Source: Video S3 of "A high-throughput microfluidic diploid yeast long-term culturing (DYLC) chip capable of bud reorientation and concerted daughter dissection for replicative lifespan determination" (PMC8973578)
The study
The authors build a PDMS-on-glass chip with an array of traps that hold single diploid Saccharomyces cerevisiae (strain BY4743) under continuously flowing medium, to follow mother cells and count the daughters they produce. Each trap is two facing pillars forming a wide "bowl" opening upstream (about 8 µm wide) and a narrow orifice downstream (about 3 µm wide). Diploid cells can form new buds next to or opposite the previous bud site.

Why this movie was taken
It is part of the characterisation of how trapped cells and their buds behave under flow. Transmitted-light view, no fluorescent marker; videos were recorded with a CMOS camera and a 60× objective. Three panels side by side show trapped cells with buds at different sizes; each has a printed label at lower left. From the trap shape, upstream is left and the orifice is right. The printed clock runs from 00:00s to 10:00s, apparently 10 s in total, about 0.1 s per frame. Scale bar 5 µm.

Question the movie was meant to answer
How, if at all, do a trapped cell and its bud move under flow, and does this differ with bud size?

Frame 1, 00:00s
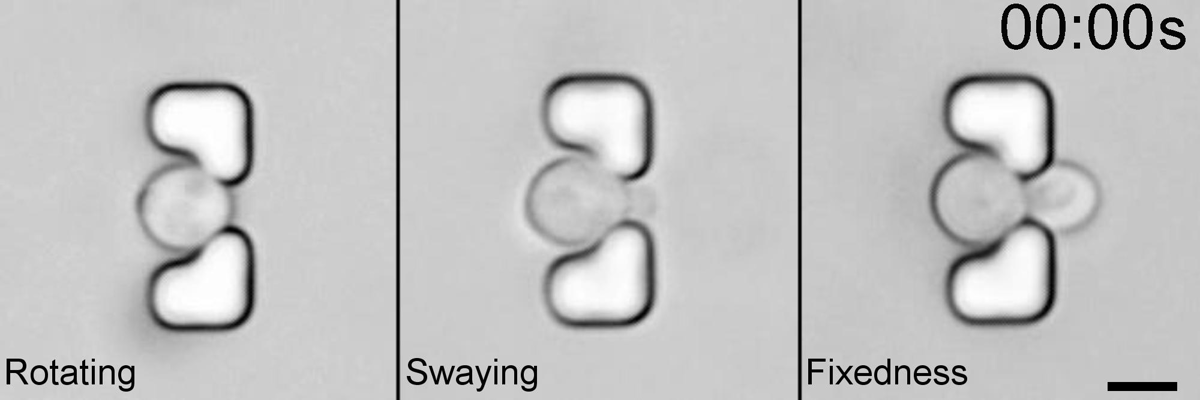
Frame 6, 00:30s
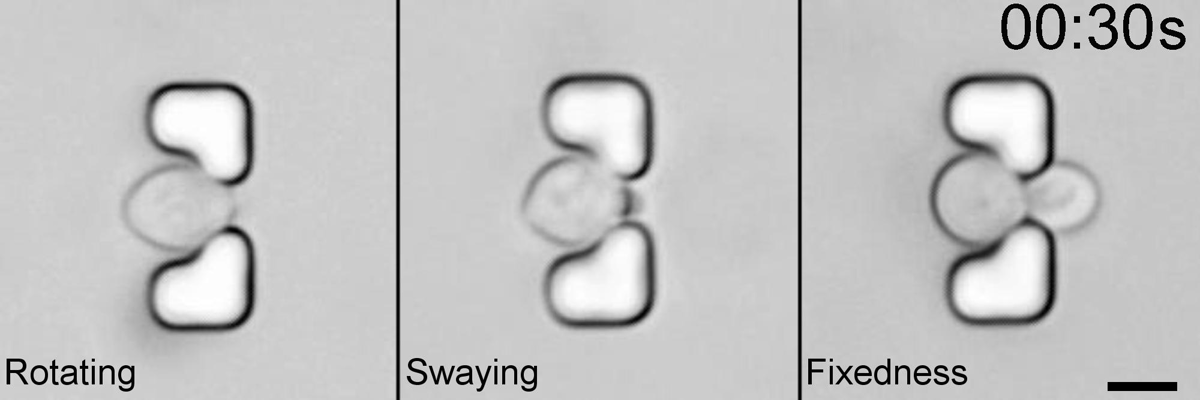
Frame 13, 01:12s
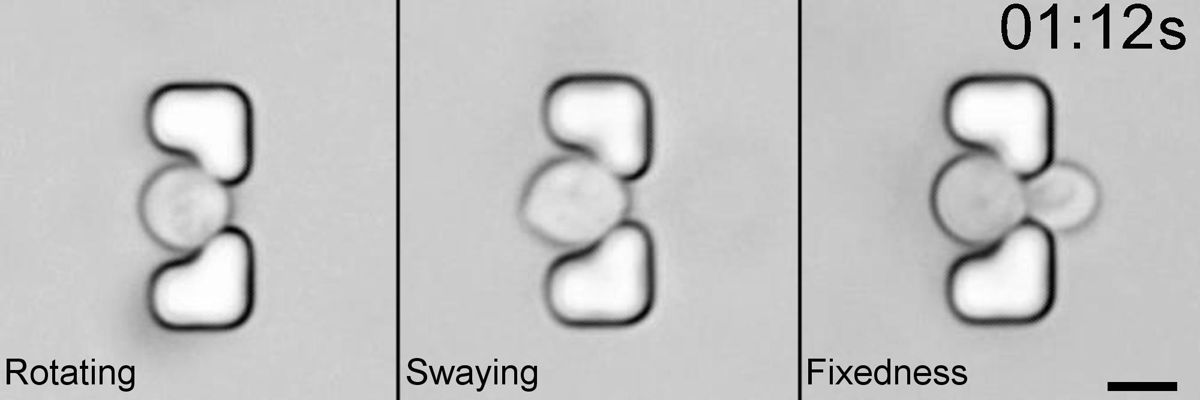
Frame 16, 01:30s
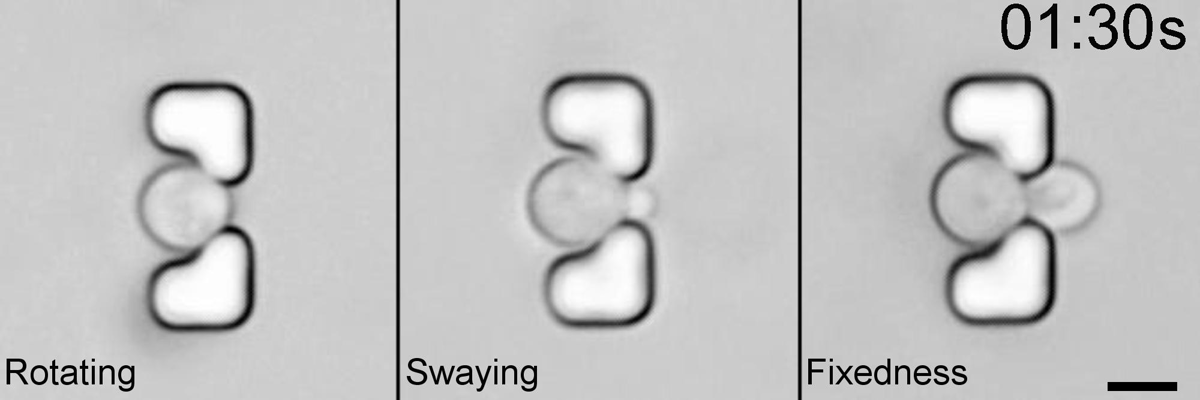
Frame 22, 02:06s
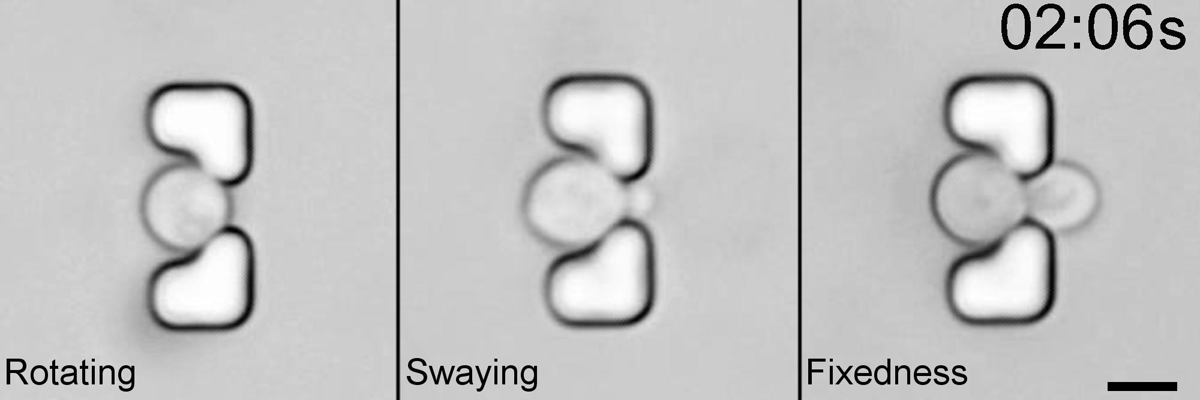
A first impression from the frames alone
The 'sway' runs round a one-way loop of poses instead of a back-and-forth swing. Seen: ordering the views by the repeating beat gives a closed series. Round mother with bright bud; pale oval mother with faint bud (frames 22, 73, 93); pale pointed mother with bud nearly hidden (13, 62, 95); pointed with dark band (6, 26, 35, 77); grey mother with grey bud beyond the band (21, 81, 92, 101); grey bud without band (12, 23, 52); round with faint bud (43, 63, 85); bright bud again. The mother's tone shifts from pale to grey out of step with her outline. Known: a stiff body rocking about one hinge would pass through the same poses in reverse. Inference: at least two movements are coupled out of phase, probably tilt plus bobbing or sliding along the flow, making an orbit in the vertical plane. The label 'swaying' would then describe a constrained gyration, between free rotation and locking.

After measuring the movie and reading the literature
A trapped yeast's sway is an orbit
In three of three swaying yeast cells filmed in flow traps, mother and small bud do not rock back and forth along one path but go round a closed loop of poses, although what drives the loop and its true speed and direction were not measured.

What could not be tested comes first. There is no side view, no change of flow and no pump record, and the camera undersamples the motion. Height change, the driver, true rate and true direction are therefore inferred or unknown.

The authors describe three stages as a bud grows: free rotation, swaying with the bud caught in the orifice, and stillness. The reader proposed that the sway is a loop rather than a swing. In the main cell this holds. The 101 views lie on a hollow ring and advance in one consistent sense in 99 of 99 two-frame steps. One phase predicts 94% of held-out image variance. With phase taken from time alone, 0.44 of the periodic variance cannot come from a retraced path; a simulated retraced path gives 0.000 and a simulated loop 0.444. Background, pillars and the fixed cell lack the rhythm.

Bud tone peaks first, then mother tone, then the upstream bulge, about a sixth of a cycle apart. Mother rim width and halo change as defocus would. The bud barely moves sideways, the bulge does not change sides, and the bud is never seen upstream, so full roll or tumbling is unlikely. One-way texture drift inside the mother fits tumbling too, but also tilt with changing focus. Tilt plus height change or sliding is the best reading, not a measurement.

Video S4 gives two more swaying cells of four. One starts still and grows into a loop while background and pillars stay steady. Its irreversible share, 0.435, exceeds all 12 matched retraced controls (at most 0.15) and matches loop controls. The second is weaker: 0.136 against at most 0.04, but its mirror ratio lies within the retraced range. So 3 of 3 swaying cells favour a loop, two firmly. The two S4 cells that stay still have buds reaching further downstream, consistent with the paper's staging, but four cells set no threshold.

In steady viscous flow one swing coordinate cannot keep oscillating (established physics), while two can. A flow-sustained loop is thus attractive. Pump pulses with a lag are not excluded. The drifting rate in S4 argues against a fixed pump rhythm, unless frame timing is uneven.

The source's simulation steps the bud through fixed angles with the mother held against the bowl, so it could not show a loop. Nearest is the source itself, which names swaying; the loop and its growth from rest are what remains new. The literature search was limited. Fast imaging at several heights, with flow varied, would settle cause and geometry.

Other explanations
1) One-hinge rocking on a retraced path: rejected for the main cell and S4 panel 0 by matched controls, disfavoured for panel 1, where the mirror ratio does not exclude it. 2% for the main cell. 2) Full roll about the flow axis: predicts sideways bud motion and an upstream point that changes sides; bud y is 0.36 px and both sides bulge together. 5%. 3) Full tumbling: bud never seen upstream in the phase-ordered series. Against this rejection: texture drifts one way in the kymographs, as tumbling would give; pitch with focus change could also give it, untested. 3%. 4) Camera artefact: symmetric blur cannot make a loop. Patches of 20-24 px keep odd fractions 0.12-0.15 at R2 0.86-0.91, but shuffled fractions are 0.11-0.23 at R2 0.04-0.06, so the fractions alone prove nothing; only the variance-weighted amounts (about 0.11-0.12 against about 0.01) do. 3%. 5) Lagged response of two coordinates to pump pulses: not excluded; drifting rate in the two S4 cells argues against a fixed pump rhythm, but uneven frame timing could mimic drift. 25%. 6) Cell deformation: not separable, unlikely for a walled cell. 5%. Rivals 1-4 and 6 concern the loop, rival 5 its driver.

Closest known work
Nearest: PMC8973578 (opened, source) names swaying and shows both movies; new is that the sway is a loop of at least two out-of-phase motions, and that one cell grows into it from rest. PMC8579017 (opened by keyword): same group, buds rotate into the orifice, ascribed to orifice flow and vertical room; no sway. PMC11657196 (opened by keyword): cites reorientation in tall traps; no oscillation. PMC4660434 (opened by keyword): says trapped S. cerevisiae are prone to rotation and position changes; no orbit. PMC7822021 (opened by keyword): no match. PMC5017491 (opened by keyword): hydrodynamic rotation of cells, not a limited orbit in a trap. PMC5843593 (abstract only): overdamped colloid oscillations, but due to viscoelastic fluid. Fluid-mechanics journals outside open PMC were not searchable.

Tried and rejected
Retraced and loop simulations for all three cells. Roll and tumbling. Flicker. Shutter patches. Against my reading: S4 panel 1's mirror ratio is inside the retraced range; its unweighted odd fraction, 0.183, equals the shuffled value, 0.19; the mirror test is not specific by itself; patch odd fractions resemble shuffled ones; kymograph texture drifts one way; S2 is withdrawn as a negative. One exact repeated frame step in S4 panel 1, at 47, before the analysed part. Still cells also give large odd fractions (0.35-0.44) from drift or noise, so the fraction means something only with a strong periodic signal. Not possible here: side view, faster imaging, altered flow.

